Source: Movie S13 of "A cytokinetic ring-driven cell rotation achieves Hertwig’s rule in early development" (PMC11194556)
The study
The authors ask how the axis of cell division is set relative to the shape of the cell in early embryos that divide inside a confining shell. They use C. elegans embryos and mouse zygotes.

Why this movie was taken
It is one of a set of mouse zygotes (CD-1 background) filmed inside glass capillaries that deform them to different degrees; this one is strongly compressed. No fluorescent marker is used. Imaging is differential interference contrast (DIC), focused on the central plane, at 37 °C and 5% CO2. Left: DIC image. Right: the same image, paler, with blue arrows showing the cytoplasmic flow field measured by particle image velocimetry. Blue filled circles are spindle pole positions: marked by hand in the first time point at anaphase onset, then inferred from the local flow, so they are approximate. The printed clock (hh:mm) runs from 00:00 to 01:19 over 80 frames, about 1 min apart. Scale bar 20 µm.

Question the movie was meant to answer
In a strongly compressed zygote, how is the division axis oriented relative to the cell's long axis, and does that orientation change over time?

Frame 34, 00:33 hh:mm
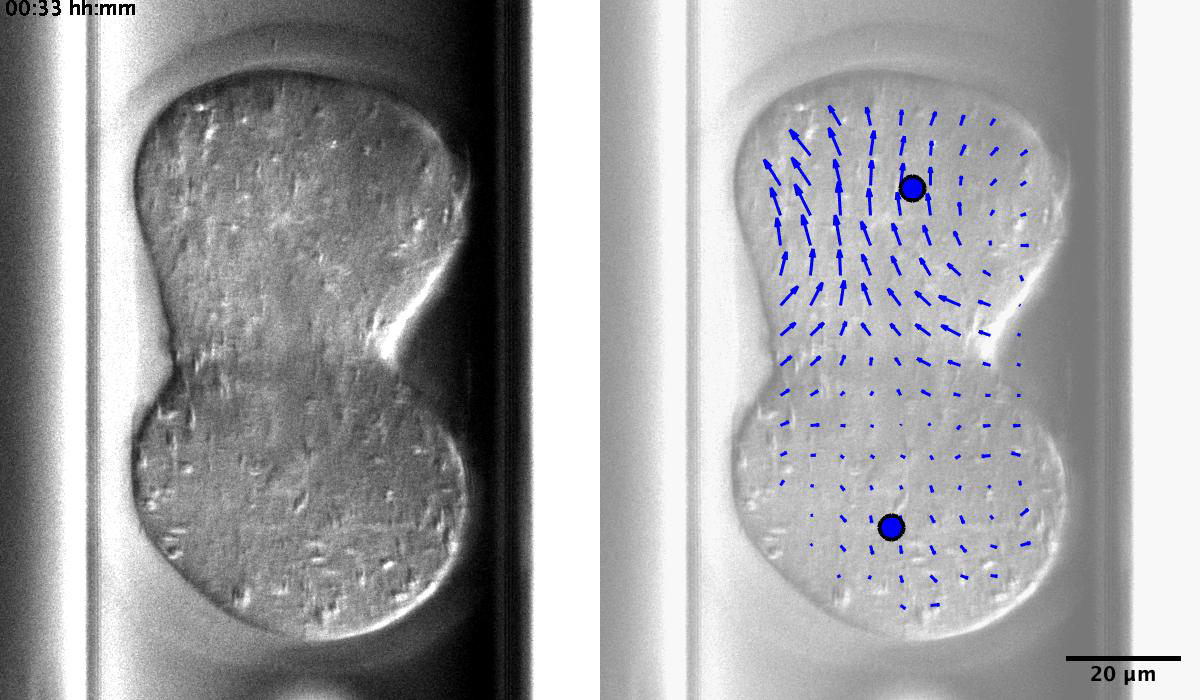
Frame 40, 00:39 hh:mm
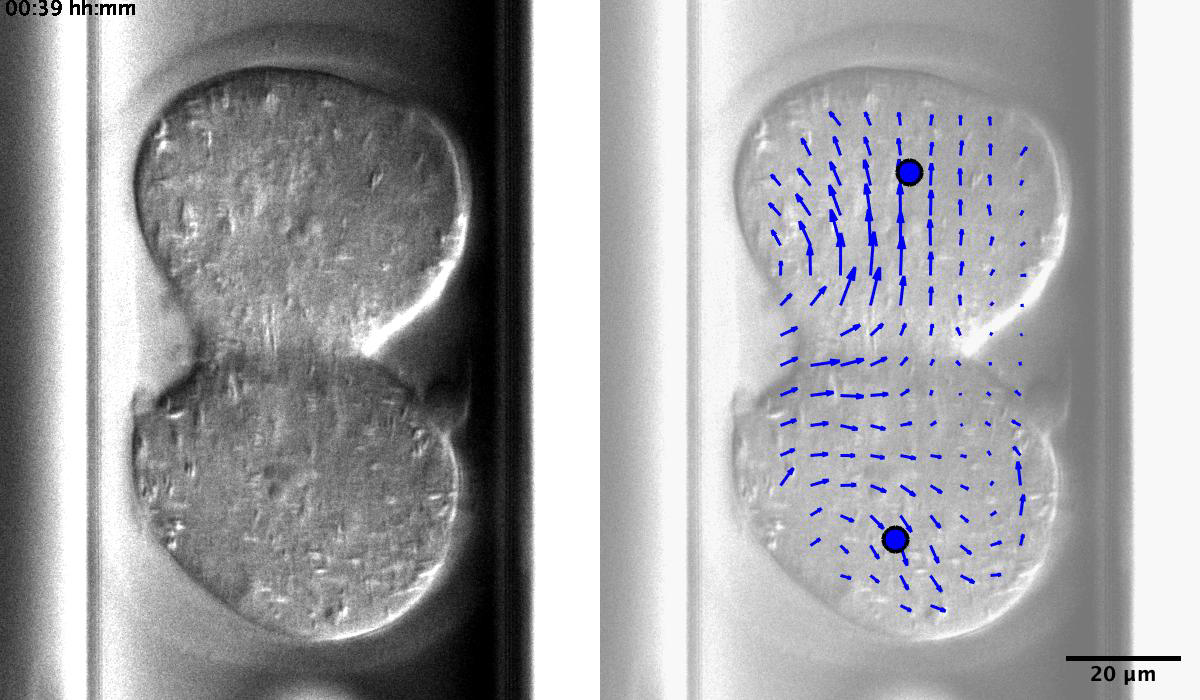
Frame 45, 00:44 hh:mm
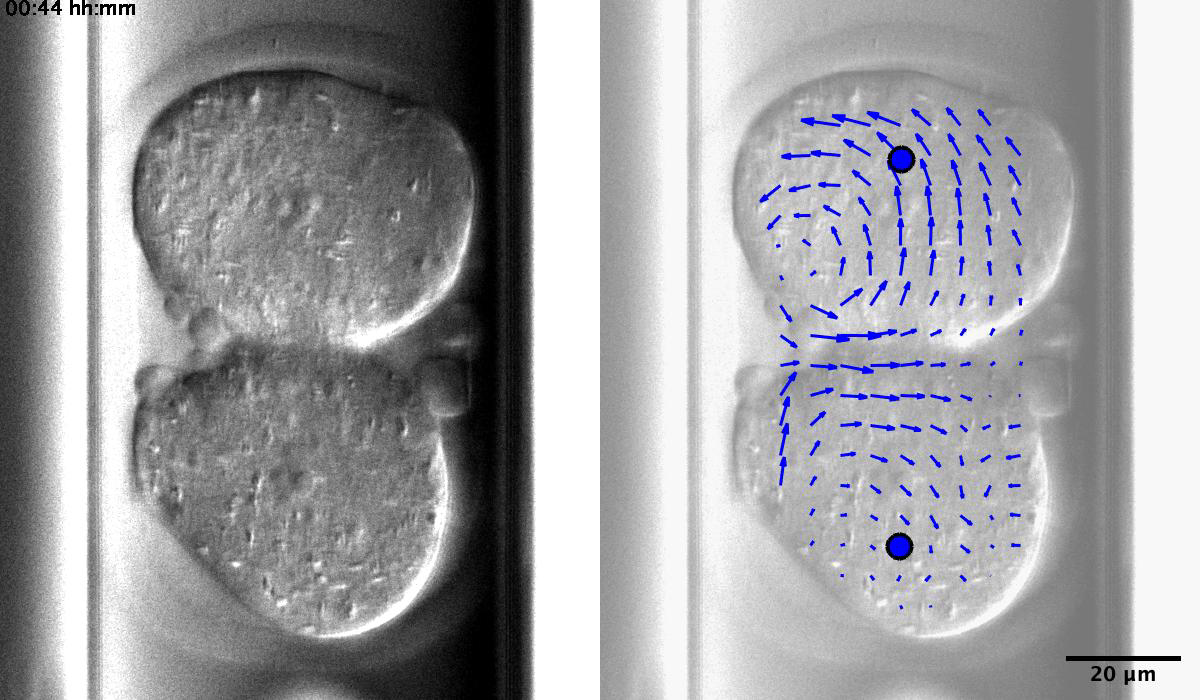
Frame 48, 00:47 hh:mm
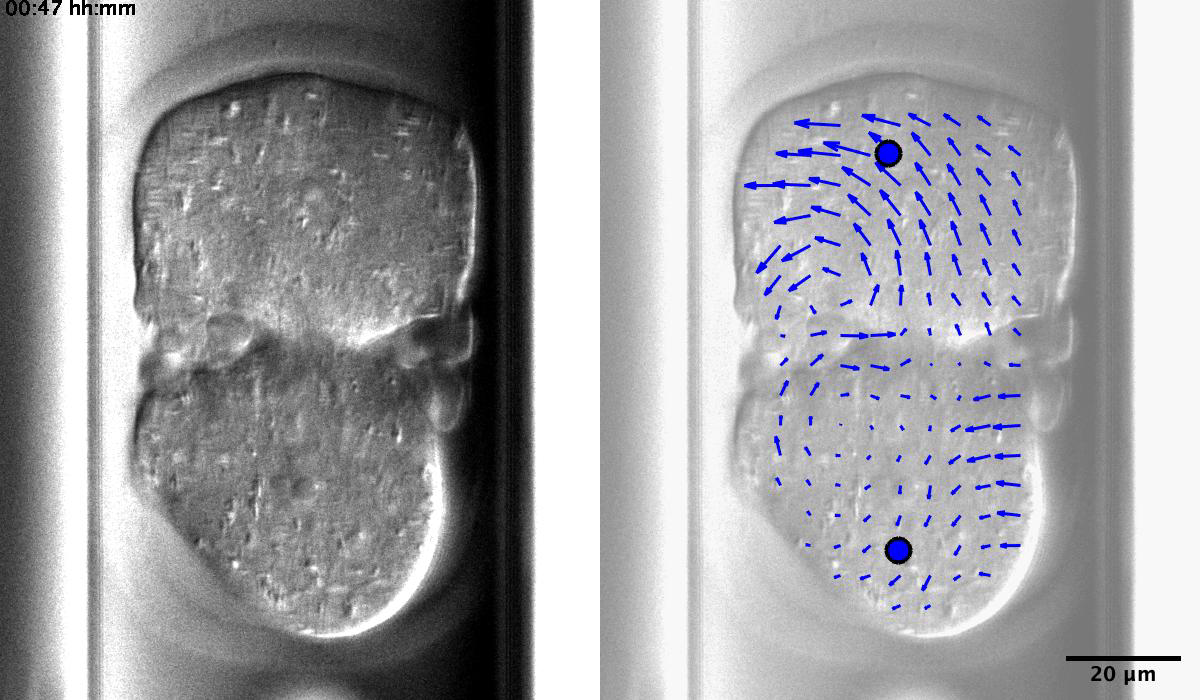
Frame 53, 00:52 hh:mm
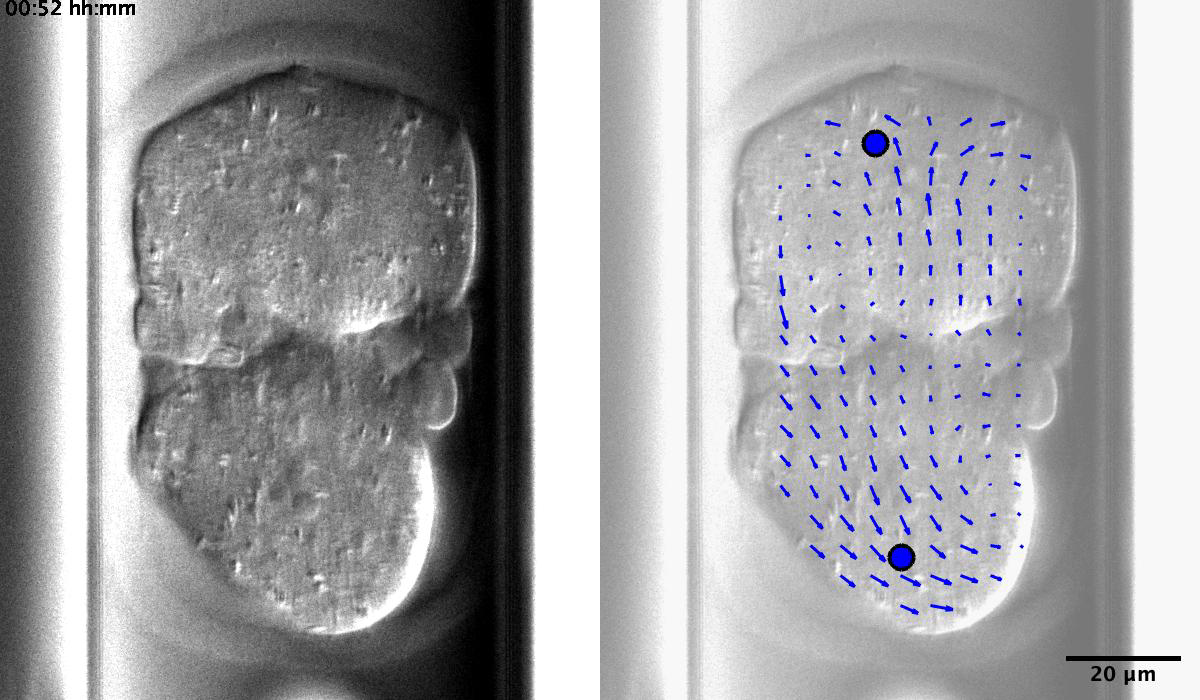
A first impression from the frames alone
One half switches from dome to barrel within about two minutes while its sister stays tapered. Seen: at 00:44-00:45 the polar-body half is round, with strong sideways streaming toward one shoulder. By 00:47 both flanks are straight against the shell and the half has filled the cleft. Ingression takes about 40 min, so this change is far faster, and the sister does not do the same. Inference: this looks like a sudden drop in cortical tension (cortical relaxation at mitotic exit) or a pressure-driven yielding of weak cortex, in one daughter first. If so, the two halves differ mechanically while still joined by an open neck. The sideways stream at 00:45 may be the moment the shoulder gives way.

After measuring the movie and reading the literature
One half of a squeezed embryo suddenly widens
Late in the first division of one tightly squeezed mouse embryo, one half widened against its shell within about four minutes while the other half was narrowing and did not fill out again until about 20 minutes later; the cause was not tested.

The claim rests on one event in one strongly compressed embryo; 0 of 3 less compressed embryos show the abrupt form, and no cause could be tested, because the movie has no marker, tension measurement or 3D.

The first reader saw the polar-body half turn from dome to barrel. The pixels bear this out. The half's width near the cleft had stayed near 280 px; between frames 45 and 49 it rose from 286 to 332 px, about 8 µm in four minutes, both flanks moving in the same minutes. The left flank's bow fell from 2.7 to 0.5 µm. The right flank had been flattening since about frame 35, so only its last part was sudden. Granule speed peaked at about 1.9 µm/min in that half and barely rose in its sister.

It is not a focus jump. Slices were picked by hand, but lower-half granules stay matched through the event and the wall does not move. Some out-of-plane motion at the left shoulder, where matching drops, remains possible.

The sister is not idle. It narrows from about frame 36 to 56, its lower left flank fastest at frames 40-48, and fills out only after about frame 68. Midplane area appears to shift to about 57:43 with a nearly constant sum (and backward outlines), but forward-carried outlines show little gain, so its size is uncertain. At interphase the authors give this embryo a ratio of 0.97.

The best explanation is that one half's cortex relaxes or yields first and spreads on the shell. The difference in shape and timing is seen; the difference in tension is inferred. A burst through the neck is not supported: flow above it was upward for ten minutes before and did not rise. Blebs gather at the cleft beforehand and the left side moves more, so local failure of a weak shoulder is a serious rival. Nuclei appear in both halves at about the same time by eye, against a large difference in mitotic exit.

Two of the three other embryos show, by eye, a slower swelling of one lobe. A link to the polar-body side cannot be claimed.

The paper does not mention the event: Fig. S8C skips from 20 to 80 min, and Fig. 5, Fig. S9 and the notes concern rotation and final size. The nearest paper opened describes rounding and distortion of uncompressed mouse zygotes. What remains new is the speed and one-sidedness under strong compression, in one embryo.

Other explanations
(1) Large bleb or local cortex failure at the left shoulder. For: blebs at the cleft beforehand, fastest flow there, left flank moves more (29 px against 17), right flank already flattening. Against: both flanks move in the same minutes. About 0.25. (2) Sister contraction pushing cytoplasm through the neck, upper half passive. For: opposite shape changes, lower left flank moving in at frames 40-48, two of three outline runs. Against: no surge at the neck, forward outline run. About 0.12. (3) Rolling or out-of-plane motion of the upper half. For: matching drops to 0.47-0.53 at the left shoulder, frames 46-48. Against: both sides spread. About 0.1. (4) Focus change or changed choice of slice (slices picked by hand). Against: lower-half granule matching. About 0.03. (5) Earlier mitotic exit in one half: nuclei are discernible by eye in both halves at about frames 40-42, against a large delay, not measured. (6) Capillary stress or stale medium, named by the authors for unequal divisions, could be the upstream cause and cannot be excluded.

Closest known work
Nearest opened: PMC8713988 (passages), CD1 mouse zygotes and two-cell embryos: rounder-distorted-rounder shape sequences, area changes, poles flattening on the zona, vortices in each nascent cell. Left as new: a fast change in one daughter only, late in furrowing under strong compression, in one embryo; I read passages, not the whole paper. PMC8982894 (passages): surface tension falls through cleavage; stage averages, not sisters in cytokinesis. Abstracts only: PMC8490981, actomyosin cleared from both poles at mitotic exit; PMC8885824 and PMC9928585, unequal cortical actin enlarging one daughter in worm and fly asymmetric divisions; PMC6391022, bleb inflation by redistribution of cytoplasm. Work on polar contractility and oscillating cytokinesis is recalled from memory and was not found in the open collection.

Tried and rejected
Slice jump: rejected as main cause by lower-half granule matching and a stable wall. The zona template hit its search limit from frame 47 because the cell apex lay inside the window; discarded. Automatic lower-left row edges locked on granules from frame 44, so lower areas in a check were discarded; the per-column lower-left edge in a check was unstable and unused. Upper-row glitches at frames 37 and 58 ignored. Neck surge at the switch: not found, against a pressure-driven transfer at that moment. Forward-carried outlines did not reproduce the upper area gain, against full reciprocity. Abrupt switch in S11, S12, S14: not seen; their flow bursts include edge and polar-body blocks, so are weak support only.

